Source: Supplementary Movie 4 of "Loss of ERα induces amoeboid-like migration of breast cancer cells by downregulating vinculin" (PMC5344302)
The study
The authors use MCF-7 human breast cancer cells to test how oestrogen receptor alpha (ERα) affects cell migration in a 3D matrix. They compare control cells, cells with the ERα gene deleted by CRISPR/Cas9 (Cas9-ERα), and Cas9-ERα cells treated with GM6001, a matrix metalloproteinase inhibitor.

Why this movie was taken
It is one of five example movies of MCF-7 cells used to define classes of cell behaviour, sorted mainly by the size (about 2 µm cut-off) and lifetime (about 2 min cut-off) of protrusions. Which of the three populations this cell came from is not stated. Cells were embedded in Matrigel, with serum-containing Matrigel placed to the right of the observation point as a chemoattractant. Imaging is phase holographic (HoloMonitor M4, ×40 objective), with no fluorescent marker; grey level reflects the phase shift of light through the cell. Single panel. The methods state one image every 2 min; no clock is printed. The printed scale bar spans 44.3 µm.

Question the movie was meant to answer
What shape and protrusions does the cell have in the 3D matrix, and how, if at all, do its shape and position change over time?

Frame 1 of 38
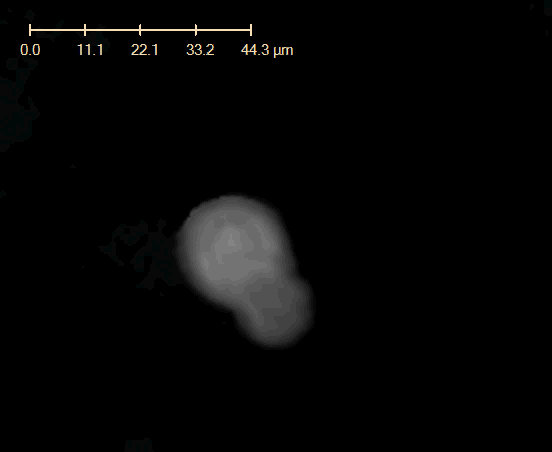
An MCF-7 breast cancer cell embedded in Matrigel, a laminin- and collagen IV-rich gel, must either open a path with matrix metalloproteinases or squeeze through existing gaps. Cells in such gels generally push forward in one of two ways. Actin polymerisation can drive slender or sheet-like protrusions that grip the matrix through integrins, or actomyosin contraction can raise cytoplasmic pressure and inflate rounded blebs where the cortex is weak or detaches from the membrane. The study asks whether ERα influences which behaviour a cell adopts, and protrusion size and lifetime are the readout. The population this cell came from is not stated.

Here the cell is rounded rather than spread, with a body about 22 µm across and one blunt lobe about 15 µm wide that extends roughly 10 µm beyond it, partly toward the serum side. The lobe is far above the 2 µm cut-off, and no thin protrusions are resolved. Its lower phase shift means that it is thinner or less dense than the body, which probably holds the nucleus. The smooth outline and broad neck suggest a large, pressure-driven bleb-like protrusion, but a small attached neighbour or daughter cell cannot be excluded. One frame cannot give the lobe's lifetime or show whether the cell is moving.

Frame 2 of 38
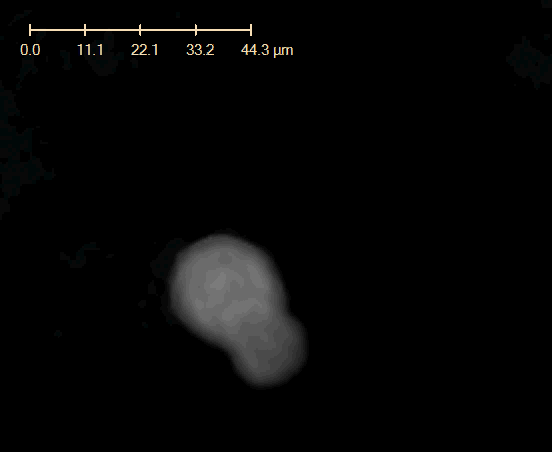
The cell keeps its two-part shape over the nominal 2 min, so the blunt lobe is not a brief bleb caught at its peak. Its width, broad neck, angle to the body and lower phase shift are all nearly unchanged. Typical blebs inflate within seconds to tens of seconds and retract in about a minute or two as actin and myosin rebuild the cortex beneath the membrane. A lobe that persists probably has a cortex that supports it against cytoplasmic pressure, although collapse and regrowth between images, or an attached cell, remain possible.

Body and lobe together shift about 8 µm, mostly sideways to the serum direction and slightly away from it. That would be about 4 µm/min, very fast for an MCF-7 cell in gel, and neither part stretches or contracts as expected from crawling or squeezing through matrix. Movement of the gel or stage is therefore the likelier cause, but no fixed landmark is available to test this.

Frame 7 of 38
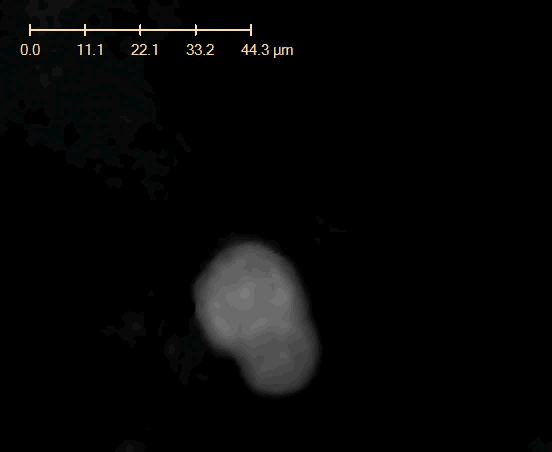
The cell keeps its blunt lobe for another nominal 10 min, making it a large, stable protrusion rather than a cycling bleb. The lobe is present in every image at nearly its original width, so repeated collapse and regrowth is now unlikely. It exceeds both cut-offs, probably with contractile cortex beneath its membrane.

The arrangement shifts modestly. The body moves about 5 µm, mainly toward the serum, while the lobe moves only about half as far, so the axis joining them turns by roughly 10° and the serum-side notch becomes shallower. Uniform stage drift cannot explain this difference. The cell may be pivoting or shifting cytoplasm around the neck, but rolling of the pair or gel deformation would look similar, and an attached cell is still possible.

The body's briefly ragged edge is probably a phase-reconstruction artefact, not filopodia. The lobe does not lengthen and the nucleus-sized body does not pass through the neck, so invasion is not shown.

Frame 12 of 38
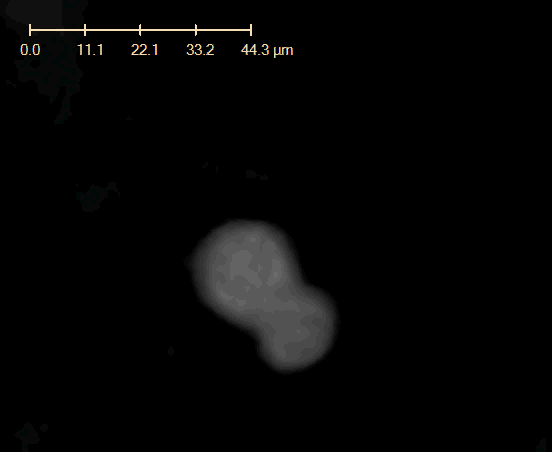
The cell bends its blunt lobe further toward the serum and draws in the junction behind it, making the lobe a more distinct compartment. Over the nominal 10 min, the axis joining body and lobe turns by roughly 12°. A notch opens on the serum side, mostly in the second half, and the neck narrows modestly, from roughly 16 to 14 µm. The lobe stays about 15–17 µm wide and extends only about 2–3 µm further from the body.

Actomyosin tightening around the neck could produce this slow constriction. The body's phase shift falls toward that of the lobe, which could mean cytoplasm moving forward. However, the phase summed over the whole pair also falls by about 13%, and neither flow nor tilting should remove material, so part of the fall probably comes from the phase baseline. A pair tilting in the gel so that its parts overlap less would also deepen the notch, so flow is unproven. A separating neighbour or daughter cell also remains possible.

Body and lobe also share a sideways shift of about 6 µm, which may be drift. No fine protrusions persist, and the body has not followed the lobe.

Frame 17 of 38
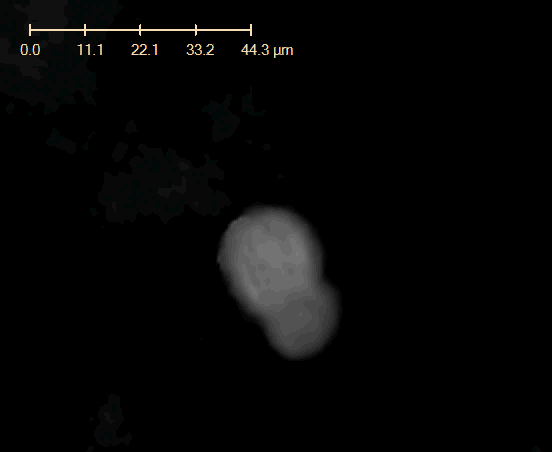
The cell carries the previous bend slightly further and then reverses it. During the first nominal 6 min the blunt lobe turns about 5° more toward the serum while tucking into or over the body, and the pair shortens from about 33 to 28 µm. Over the last 4 min the axis turns back by about 20°, as the body moves mainly sideways and the lobe drops slightly back from the serum and partly re-emerges. Over the whole 10 min the body moves about 5 µm, mainly toward the serum, and the lobe only about 2 µm, for a net reversal of roughly 15°. The earlier turn of the lobe toward the serum was therefore a temporary swing, not sustained steering.

Meanwhile the body broadens and becomes angular, then narrows to an oval, although the summed phase dips by about 17% during the narrowing, so part of it may lie in the reconstruction. The body's phase shift ends higher, while the lobe's changes little. Actomyosin contraction could thicken the body or draw cytoplasm back from the lobe, but a pair tilting in the gel would look similar.

The neck widens to about 17 µm as the lobe tucks in and returns to about 15 µm, so it shows no progressive pinching. This weakens the case for a separating daughter, but not for an attached neighbour. The transient ragged edge coincides with background noise and is not evidence of filopodia.

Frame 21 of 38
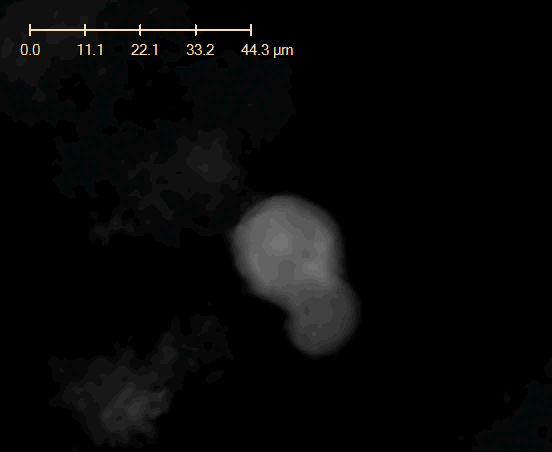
The cell rounds up its body and draws in the neck again, so the blunt lobe stands out more clearly. Over the nominal 8 min the oval body becomes nearly circular, about 21 µm across, and a notch deepens on the side away from the serum, most clearly at the end. The neck narrows from about 15 to 13 µm, while the lobe stays 14–15 µm wide. The lobe's phase shift falls by about a fifth, more than the body's, as small dense patches become more distinct in the body, perhaps vesicles or nuclear structure. Cortical actomyosin tension could round the body and press some cytoplasm back from the lobe, and the nearly unchanged summed phase allows such a transfer. Tilting could also do this, and the background becomes steadily more uneven, so the lobe's fall is not secure.

Body and lobe shift together by about 4 µm, mainly toward the serum, with little net turning. Slow migration is possible, but drift would look the same. The body has not entered the lobe, and the recurrent neck narrowing leaves an attached cell possible.

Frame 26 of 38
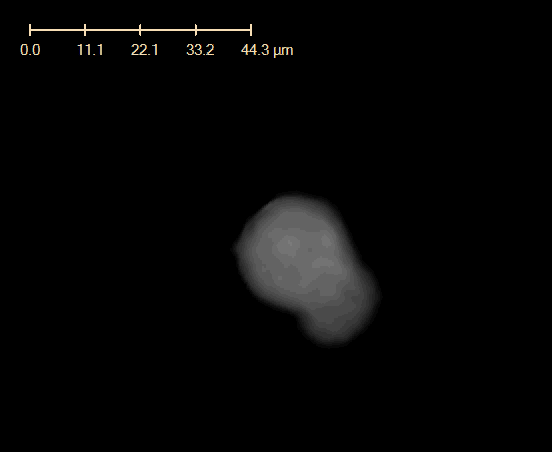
The cell swings its blunt lobe toward the serum and draws it back against the body, partly undoing the recent constriction. Over the nominal 10 min the axis joining them turns by 10–13°, most of it within one 2-min interval, and in the last interval the part of the lobe clear of the dense body shortens from about 13 to 9 µm. The neck broadens from about 13 to 15–16 µm. Much of that gain appears in a single earlier interval, together with a background change that also raises the pair's summed phase by about 18%, so part of the widening is probably not real. The recurrent narrowing and widening still argues against progressive separation of a daughter cell.

Relaxing actomyosin around the neck could let cytoplasm pass into the lobe, and the body's denser material now reaches the lobe's base. However, tilting that increases their overlap would look the same, and the lobe's rise in phase came with the background change rather than with this approach.

The body ends only 1–2 µm closer to the serum, no more than the pair's jitter between images, so migration is not shown. The persistent protrusion changes shape without leading the body forward.

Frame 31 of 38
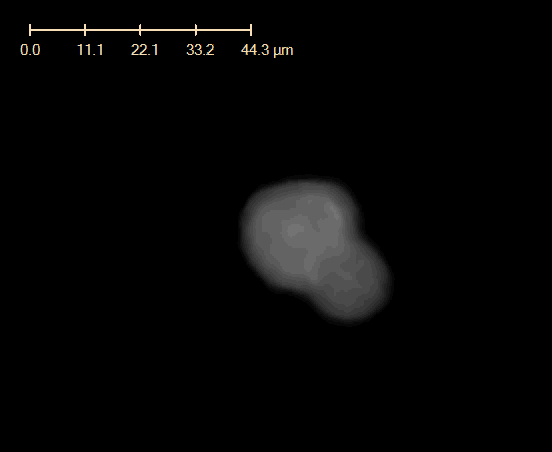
The cell's blunt lobe emerges again from against the dense body, which then changes shape, so the apparent forward flow seen last time was temporary. Over the first nominal 4 min the boundary between dense body and thinner lobe moves from about 9 to 13 µm behind the lobe's tip and sharpens, while the lobe swings about 5° away from the serum. The lobe then swings back by about 10°, and the boundary becomes gradual again without moving far. Actomyosin contraction could push cytoplasm back, but a boundary that sharpens and softens with the swing, without lasting neck narrowing, also fits a small tilt that changes how far the two parts overlap.

The body first becomes rounder and slightly elongated, then over the last 4 min broadens, flattens on the side away from the lobe and forms a shoulder above a new serum-side notch. Uneven cortical tension or matrix resistance could produce this. The neck ends near 15–16 µm, almost unchanged.

Body and lobe both shift about 4–5 µm, mainly sideways to the serum direction, so drift is possible and directed migration is not shown. No fine protrusions persist.

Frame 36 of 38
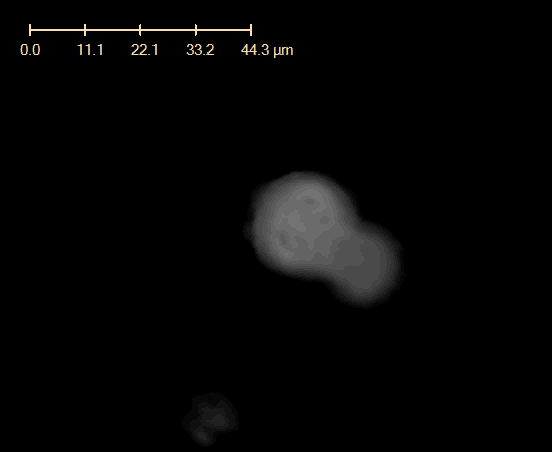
The cell swings its blunt lobe toward the serum again, after a brief move the other way, and rounds its body as the neck tightens. Over the first nominal 4 min the lobe turns about 10° away from the serum. It then swings back by about 20° over the next 6 min, half of it within one 2-min interval, for a net turn of roughly 10° toward the serum. Such reversals again suggest rocking on a pliable gel or flexible neck rather than steering.

The body loses its flattened side and shoulder and becomes nearly circular, about 21–22 µm across, while the neck narrows from about 16 to 13–14 µm and stays there for the last several minutes. Rising cortical actomyosin tension could do both, though tilting remains an alternative. The latest image also has a lower summed phase than the one before, so its slightly smaller outline is partly a baseline effect. The small low-phase spots and the faint rear fringe stand out only in that image, so they are not good evidence for vacuoles or filopodia.

The lobe persists, moving about 4 µm against the body's 2 µm, with no sign that the body is passing into it.

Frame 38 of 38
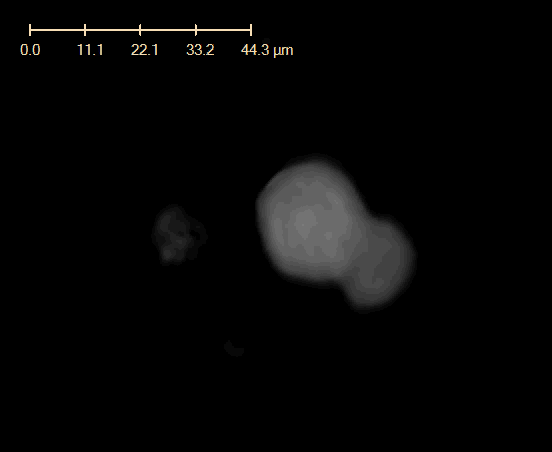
The cell's body becomes more angular and its outline larger against the blunt lobe, but the body does not pass through the neck. Over the nominal 4 min the body lengthens from about 22 to 25 µm, first as a smooth oval, then with flattened, angular sides. The lobe broadens by perhaps 3 µm, and the neck opens slightly, from about 13 to 15 µm. The summed phase rises by about 20%, almost in step with the outline. A cell cannot add that much dry mass in 4 min, so part of the enlargement reflects a shift in phase baseline; the flattening is the firmer change. Uneven cortical tension could produce it, but tilting remains possible. The low-phase spots vanish within one interval, so they were probably not vacuoles.

A faint object about 10 µm across, probably a cell fragment or debris, passes at a steady 9–10 µm/min or so, while the cell shifts only about 2 µm, mostly toward the serum. This is not shared stage drift; it suggests liquid flow at some depth, which might also rock the cell if it is loosely held.

Across the nominal 74 min the cell maintains one large, long-lived lobe with reversible shape changes. The pair as a whole ends about 17 µm nearer the serum, a displacement that pivoting alone cannot explain, but slow drift of the gel or field could, so directed migration is possible and not proven. An attached neighbour remains possible.

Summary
In a 3D matrix, a cancer cell generally advances by actin-driven protrusions that grip the matrix or by pressure-driven blebs, and actomyosin contraction sets how round it stays. This MCF-7 cell stays rounded, with a body about 22 µm across and one smooth, blunt lobe about 15 µm wide, from 0 to 74 min (nominal). Ordinary blebs retract within 1–2 min (PMC4632591); this lobe lasts many times longer, so a contractile cortex probably supports it. The neck narrows to about 14 µm by 22 min and to 13 µm by 40 min, is 15–16 µm by 50 min, and tightens again to 13–14 µm by about 66–70 min. The body alternates between round, oval and angular outlines without entering the lobe. Some of the apparent swelling and shrinking follows jumps in the phase baseline. After early reversals, the lobe's axis turns about 30° toward the serum between 40 and 74 min, in back-and-forth swings. The body ends about 15 µm nearer the serum, about 0.2 µm/min and fastest between roughly 20 and 45 min. Slow drift could account for part or all of this.

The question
The movie answers this partly. Shape and protrusion class are clear: the cell is rounded, with a single large, long-lived, bleb-like lobe far above the 2 µm and 2 min cut-offs, and no persistent fine protrusions are resolved (frames 1, 7, 21, 31, 38). The study's other example labelled "stable-bleb" (Supplementary Movie 9) shows the same two-part form, so this cell fits that class. Shape changes are modest and reversible. Position changes: the body lies progressively closer to the serum in the same frames, and the lobe gains about 20 µm in that direction. This fits slow, rounded, amoeboid-like movement with the lobe on the serum side. Comparison recordings leave this open: a "stable adhesion" cell (Supplementary Movie 1) mostly shifts only about 2 µm over any 74 min, but in another (Supplementary Movie 6) the cell and a neighbour move together by about 10 µm, partly toward the serum, as whole-field drift would. The movie cannot identify the population or test the roles of ERα or matrix metalloproteinases.

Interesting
1. The neck narrows and widens over about 10–30 min. It could be a contractile actomyosin ring that gates cytoplasm flow; in confined melanoma cells, myosin concentrates at the neck of the large leader bleb (PMC8253594). Confidence is low, because tilting changes the overlap in the same way. Live myosin II and F-actin reporters with 3D imaging, plus blebbistatin, would test this.

2. The lobe keeps a lower phase shift than the body in all frames. It may be a thinner, organelle-poor compartment that excludes the nucleus; an attached neighbour or daughter cell would be the alternative. Confidence is moderate for the difference and low for its cause. Nuclear and membrane dyes, or photobleaching a cytoplasmic fluorophore to test continuity, would decide.

3. The lobe turns toward the serum in the second half, while a faint particle drifts past near the end. In zebrafish progenitors, high contractility gives a stable pear shape with a large spherical front, and such cells move fast, about 17 µm/min, when confined (PMC4328143). This cell is roughly 80 times slower, so a stable bleb shape here does not bring fast migration. The turn could be chemotactic polarisation or passive rocking by flow in a loose gel. Confidence is low. Beads embedded in the gel and a control without a serum gradient would separate these.

